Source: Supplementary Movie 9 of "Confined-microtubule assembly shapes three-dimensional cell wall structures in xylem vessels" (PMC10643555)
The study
The authors ask what the plant microtubule-associated proteins MAP70-5 and MAP70-1 do when Arabidopsis metaxylem vessel cells build cell wall arches over their pits. They use mutant plants, live imaging and tests with purified proteins.

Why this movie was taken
It belongs to the cell-free gliding assays, which test how MAP70-5 affects microtubules. Taxol-stabilised microtubules made from porcine brain tubulin labelled with ATTO565 (the only signal shown, in greyscale) lie on glass coated with the motor kinesin-1, which propels them when ATP is present. The buffer contains recombinant GFP-MAP70-5 (2 µM in the methods); its GFP is not shown. Short microtubules at low concentration were used in this part of the work to reduce contact between them. Single panel, TIRF microscopy, one image every 5 s, 25 frames (about 2 min); no clock is printed, and the time since MAP70-5 was added is not stated. Scale bar 10 µm.

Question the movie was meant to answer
How do the shape and path of a gliding microtubule behave over time in the presence of MAP70-5?

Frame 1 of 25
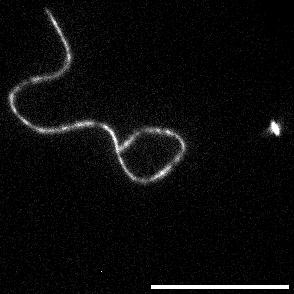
Kinesin-1 motors fixed to the glass step toward a microtubule's plus end, so with ATP they push the filament along with its minus end leading. Taxol keeps the brain tubulin polymerised, so changes of shape should reflect bending and transport rather than growth or shrinkage. The leading tip sets the path: it swings until the next motor catches it, and the rest of the filament normally follows the same track. Microtubules are stiff, with thermal persistence lengths of 1–5 mm and gliding-path persistence lengths of 0.1–0.5 mm in other work (PMC8866476), so they typically glide along straight or gently curved paths. The experiment asks whether MAP70-5, which is in the buffer but not imaged, changes that behaviour.

The ATTO565-tubulin signal shows one microtubule, roughly 32 µm along its contour, already strongly bent. It winds through alternating left and right curves, and one end closes a loop about 4–5 µm across, meeting the filament's own side. Thermal motion alone would hardly bend an ordinary microtubule this tightly, so motors are probably forcing or holding the curves, perhaps with MAP70-5 making the lattice easier to bend. Uneven motor attachment or a snagged tip could also contribute. The separate compact bright body is probably a tubulin aggregate or a short fragment. One frame cannot show which end leads, or whether the filament is moving.

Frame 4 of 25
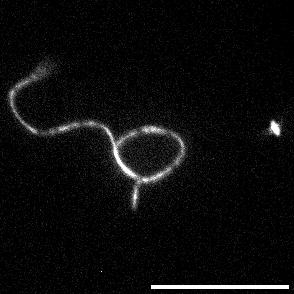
The kinesins are driving the microtubule with its loop end in front, so that end should be the minus end. The two ends advanced by similar amounts, roughly 5 µm each: the front ran on while the rear slid out of its outer bend, so this is transport, not growth or shrinkage. Progress was uneven. In the first 5 s both ends moved less than 0.5 µm, then each made 2–3 µm per 5 s. The shaft did not visibly buckle behind the waiting tip, so the motors probably paused along the whole filament rather than pushing hard against a blocked front; the cause is not visible, and contact of the tip with its own side, or brief sticking perhaps helped by MAP70-5, is possible. The tip then ran alongside that stretch, doubling the tubulin signal, and a piece about 2 µm long now points out of the loop where it had been heading, most simply the front itself leaving the curve.

The shaft keeps passing through nearly the same curves, as expected when it follows the tip's track, although the loop became rounder near the contact. The rear end is now blurred, probably because it has lost its last motors and swings freely.

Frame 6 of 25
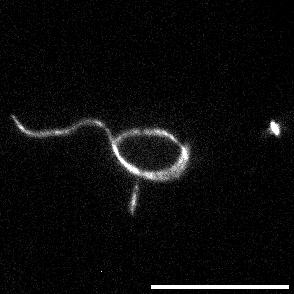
The kinesins are now driving the microtubule's front around the loop for a second lap. The rear advances about 2.5 µm per 5 s (roughly 0.5 µm/s, close to the 0.48 µm/s measured for full-length fly kinesin-1 in another gliding assay, PMC5175155), while the stretch of doubled tubulin signal lengthens at a similar rate along the base of the loop and then up its far side. The loop stays about 5 µm wide as the lattice slides through it, so the bend persists as a track rather than straightening. The broad, fuzzy overlap suggests two stretches lying loosely side by side; self-contact, perhaps strengthened by MAP70-5, may be steering the front.

The outward piece, about 2 µm long, is now separated by a gap and has barely moved, so it is no longer part of the moving front. It may be a tip that snapped off at the sharp bend, or a separate fragment that only touched the loop. Its tubulin signal per length is at least that of the single shaft, so it is probably a whole microtubule piece rather than a split-off bundle of protofilaments, which carries about half the signal (PMC5175155). Few or inactive motors probably hold it. The rear is sharp again, so motors have probably recaptured it.

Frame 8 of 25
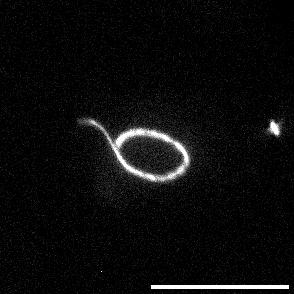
The kinesins have wound the microtubule almost completely into a two-layer ring. Its front has run up the far side and back along the top to where the tail enters, while the tail fed in about 6 µm in 10 s, slightly faster than before at roughly 0.6 µm/s. Two laps of roughly 13 µm plus the remaining tail come to about 30 µm, so transport alone accounts for the winding. That is about 2 µm less than the filament measured at the start, the length of the piece left outside, which favours a snapped tip without proving it.

The fuzzy overlap has tightened into a narrow, bright band, so the two laps now lie close together. The front retraced its own curve instead of heading off straight, which suggests guidance by self-contact, a lattice that holds its curvature, or both. MAP70-5 could promote either by linking the layers or softening the lattice, but its position is unseen.

The short piece swivelled, blurred and vanished into a faint haze. It probably lost its last motors and diffused out of the thin TIRF layer; taxol makes depolymerisation unlikely.

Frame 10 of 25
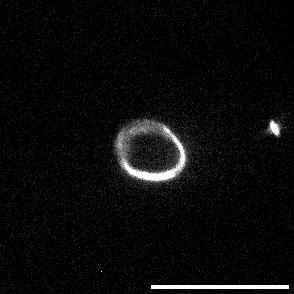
The kinesins have finished reeling in the microtubule's tail, so the whole filament now lies in a closed ring of slightly more than two laps. In the first 5 s the tail shortened by roughly 3 µm to a small stub, at the usual gliding speed, and the stub then disappeared into the coil.

In the next 5 s, the arc where the tail had entered lost its grip on the surface. Its tubulin signal dimmed and spread to about 1 µm wide, as expected if motors let go and the arc swung freely, partly out of the TIRF layer. The opposite side stayed sharp, so motors probably still hold it. At the gliding speed, both the front and the tail end should by now have been carried into that sharp side, and it has the strongest signal, as a short third layer would.

The ring also became rounder, from about 5.8 × 3.7 to 5.4 × 4.5 µm across its outer edge, probably because the freed lattice shared its bending more evenly. The ring stays closed, but this is weak evidence for cohesion between layers: if both free ends lie in the held side, a released arc between held stretches can bow but cannot spring open. Motor confinement, MAP70-5 crosslinks and a curved or softened lattice all remain possible.

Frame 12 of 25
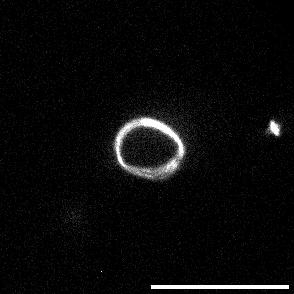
The kinesins are now turning the coiled microtubule in place, so linear gliding has become rotation. The stretch with the strongest tubulin signal, probably where the layers overlap most, moved from the ring's base, up the side and onto the top. The loose, dim stretch travelled the same way around, from the upper side to the base. Both shifted by roughly 140° in 10 s, about 0.5 µm/s along the circumference, close to the earlier gliding speed and in the direction the front was running.

The loose arc therefore moves with the filament, and the glass beneath its old position now holds a sharp, bright arc, so a motor-poor patch of glass alone is unlikely to explain it. The arc stays roughly opposite the brightest stretch. With about 30 µm of filament on a 13 µm circumference, the brightest stretch is probably a short third layer bounded by the two free ends, so the loose arc is probably a two-layer part of the coil away from either end, poorly bound for reasons the movie does not show.

The ring kept its 4.5–5 µm width and nearly its position, so its curvature persists while the lattice circulates. Layer cohesion or a curved lattice, possibly promoted by MAP70-5, would explain this, as would motors holding the ends on their track; the movie cannot separate them.

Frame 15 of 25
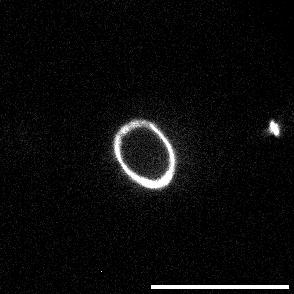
The kinesins keep circulating the coiled microtubule in place. The stretch with the strongest tubulin signal travelled from the top, down the side opposite the loose arc and round to the base, roughly 220° in 15 s. That is about 0.5–0.6 µm/s along the lattice, so confinement has barely slowed the motors. This stretch keeps its place relative to the loose arc, as expected for a short third layer carried round with the filament's ends.

The loose arc also moved round with the filament. It first spread to about 1 µm wide, then largely tightened, leaving only a slightly fuzzy stretch at the top, so motors probably recaptured it or its layers came back together.

The ring changed from nearly round to an oval of about 5.4 × 4 µm across its outer edge, while the circumference of its centre line stayed near 13 µm, so the coil is compliant but its layers did not slip into a wider or tighter ring. It was probably pulled by unevenly spaced motors. It survived both loosening and deformation without opening. Since the loosening lay opposite the probable free ends, motors holding those ends on the track could explain this as well as cohesion or lasting lattice curvature, either possibly promoted by MAP70-5.

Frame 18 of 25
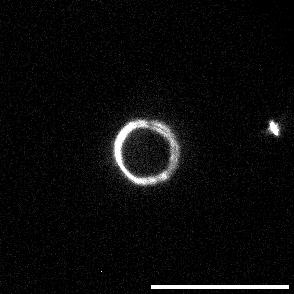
The kinesins keep the coiled microtubule circulating in place. The stretch with the strongest tubulin signal passed from the base, up one side, over the top and down to the opposite side, roughly 210° in 15 s. That is about 0.5 µm/s along the lattice, with no clear sign of slowing. The fuzzy stretch went round with it, keeping to roughly the opposite side of the ring, so it probably belongs to a particular part of the coil.

For the first 10 s the oval kept nearly the same orientation while the lattice slid through it. Surface motors were therefore probably shaping the oval, rather than a fixed bend in the filament. In the last 5 s the fuzzy arc dimmed and spread to nearly 1 µm, with hints of separate strands, and the ring became almost circular. Motors there probably let go, allowing the bending to even out, as in frame 10. The arc bulged only slightly and did not spring open, but it lay opposite the bright overlap where the free ends probably are, so the held side alone could keep the coil closed. The separate strands show that any bonding between layers is not continuous there; MAP70-5's role is still unseen.

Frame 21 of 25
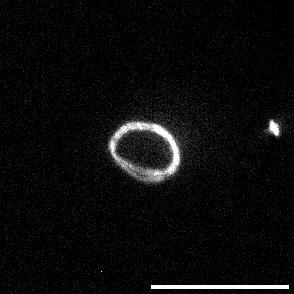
The kinesins still circulate the coiled microtubule in place. The brightest tubulin stretch travelled from one side, through the base and up the other side, roughly 230° in 15 s, or about 0.55 µm/s along the lattice. The loose stretch moved the same way on the opposite side, tightening within 5 s and then opening again, so its layers or motors can re-engage but do not stay bound.

By the end, the coil had deformed from a near-circle to an oval of about 5.3 × 4.3 µm across its outer edge. At the base, the strands parted: an inner one took a straighter path while an outer one bowed outward, and tighter bends flanked them. The inner strand was probably pulled straight by motors or relaxed elastically. This weakens my idea that release simply rounds the ring, since loosening now accompanies flattening.

The coil nevertheless stays closed, with the bright overlap and its probable free ends still sharp on the other side. Cohesion must therefore be partial and renewable, if present, and may not be needed: MAP70-5 crosslinks, a softened lattice or motor confinement of the ends remain possible.

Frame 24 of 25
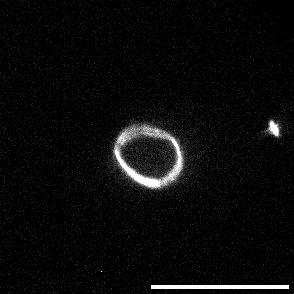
The kinesins keep the coiled microtubule circulating in place. Its brightest tubulin stretch ran from one side over the top, down the other side and onto the base, roughly 225° in 15 s, or just under 0.6 µm/s along the lattice. Since the coil closed, it has made nearly three turns in 70 s without slowing or letting an end escape.

The loose stretch tightened for 10 s, then reopened at the top to about 1 µm wide, about where rotation should have carried it. This supports a poorly bound part of the coil that motors or neighbouring layers repeatedly recapture. However, a milder fuzziness lingered at the ring's lower flank while the lattice slid past, so local motor spacing may matter too, and I ruled that out too readily at frame 12.

The ring became more angular and shifted by only about 0.4 µm. A persistent circular path fits MAP70-5 softening or crosslinking the lattice, but testing that requires comparison without MAP70-5.

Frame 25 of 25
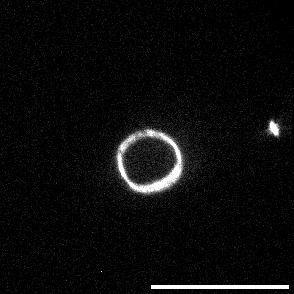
The kinesins keep the coiled microtubule circulating to the end of the movie. Its brightest tubulin stretch moved from the base onto the adjoining flank, roughly 50° in 5 s, or about 0.4 µm/s. Single steps vary this much as arcs loosen and tighten; the coil still completes about three turns in the 75 s since it closed, averaging a little over 0.5 µm/s, with no lasting slowdown and no end escaping.

The loose arc narrowed from about 1 µm to little more than half that, leaving a milder fuzzy stretch displaced in the direction of rotation. Motors probably recaptured it, or its layers rejoined. The bright stretch is now broad on the flank that was fuzzy before, which modestly supports local motor spacing as a second influence, although strong signal also looks wider.

The coil became rounder again, about 4.6–5 µm across, with one flattened flank, and crept a further 0.3–0.4 µm over the glass while the bright aggregate stayed put, so its track is not pinned to fixed points. In this example, a winding path became stable circling. MAP70-5 could favour this by softening, curving or crosslinking the lattice, but one filament without a control cannot distinguish these from chance self-capture.

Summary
Surface-bound kinesin-1 uses ATP to push the taxol-stabilised microtubule, whose front sets the path for the rest. At 0 s the filament, about 32 µm long, was already winding, with its front end in a loop. After a brief pause of the whole filament, its front ran along its own side and, by 25 s, was on a second lap, while the tail fed in at about 0.5–0.6 µm/s. By 35 s most of the filament lay in a two-layer ring, and by 45 s the tail was fully reeled in. From then until 120 s, the coil made about three turns, averaging a little over 0.5 µm/s along the lattice, while the ring as a whole crept less than 1 µm. It stayed 4–5.4 µm across its outer edge, alternating between round and oval with a nearly constant circumference. One arc repeatedly loosened and tightened, probably as motors or neighbouring layers released and recaptured it, but no end escaped. Transport therefore continued while net travel nearly stopped. Self-contact, persistent lattice curvature and motor confinement could all have maintained the coil; MAP70-5 itself was not imaged.

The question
In the presence of MAP70-5, this microtubule went from a winding path to a closed coil and then circled almost in place. The movie answers the descriptive question clearly for one filament: frames 1–8 show looping and winding, frame 10 the closed ring, and frames 12–25 persistent circling with changing ring shape. It answers only partly what MAP70-5 does. Tight curvature and stable circling are consistent with a softened or curved lattice, or with crosslinked layers. However, self-contact and motor forces could also produce a coil, the filament was bent before the movie began, and this movie contains no control. The paper's companion recordings lean toward an effect: with MAP70-5 at low filament density another ring, about 8 µm across, is still present after more than 5 min, whereas in the frames sampled from the low-density control most microtubules glide nearly straight and none forms a ring. Yet a control filament buckled tightly, and in the dense control one curled into a loop about 2 µm across, so tight bending does not require MAP70-5. Stiffness cannot be inferred from this movie alone.

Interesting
1. The loose arc travels around with the coil, repeatedly opening and tightening, and stays roughly opposite the brightest stretch. That stretch is probably a short third layer bounded by the two free ends, so the loose arc is probably a two-layer region away from the ends, and the coil could stay closed without layer cohesion. Moderate confidence in the movement, low in the cause; local motor spacing may contribute. Test by marking the filament's ends, imaging GFP-MAP70-5 at the same time and varying motor density.

2. The front follows its own earlier lap, so the layers lie parallel, and circling is about as fast as gliding. Parallel layers would let the motors drive them all the same way. Confident about the geometry, less about guidance by contact. Test with polarity-marked microtubules, and filaments too short to touch themselves, with and without MAP70-5.

3. A piece about 2 µm long was left outside the loop, then disappeared by frame 8. Its front tip may have snapped off at a sharp bend: the wound filament is about 2 µm shorter than at the start, and the piece is as bright per length as a single microtubule. It may instead have been a separate fragment. Low to moderate confidence; test with faster imaging and breakage counts at matched curvature, with and without MAP70-5.

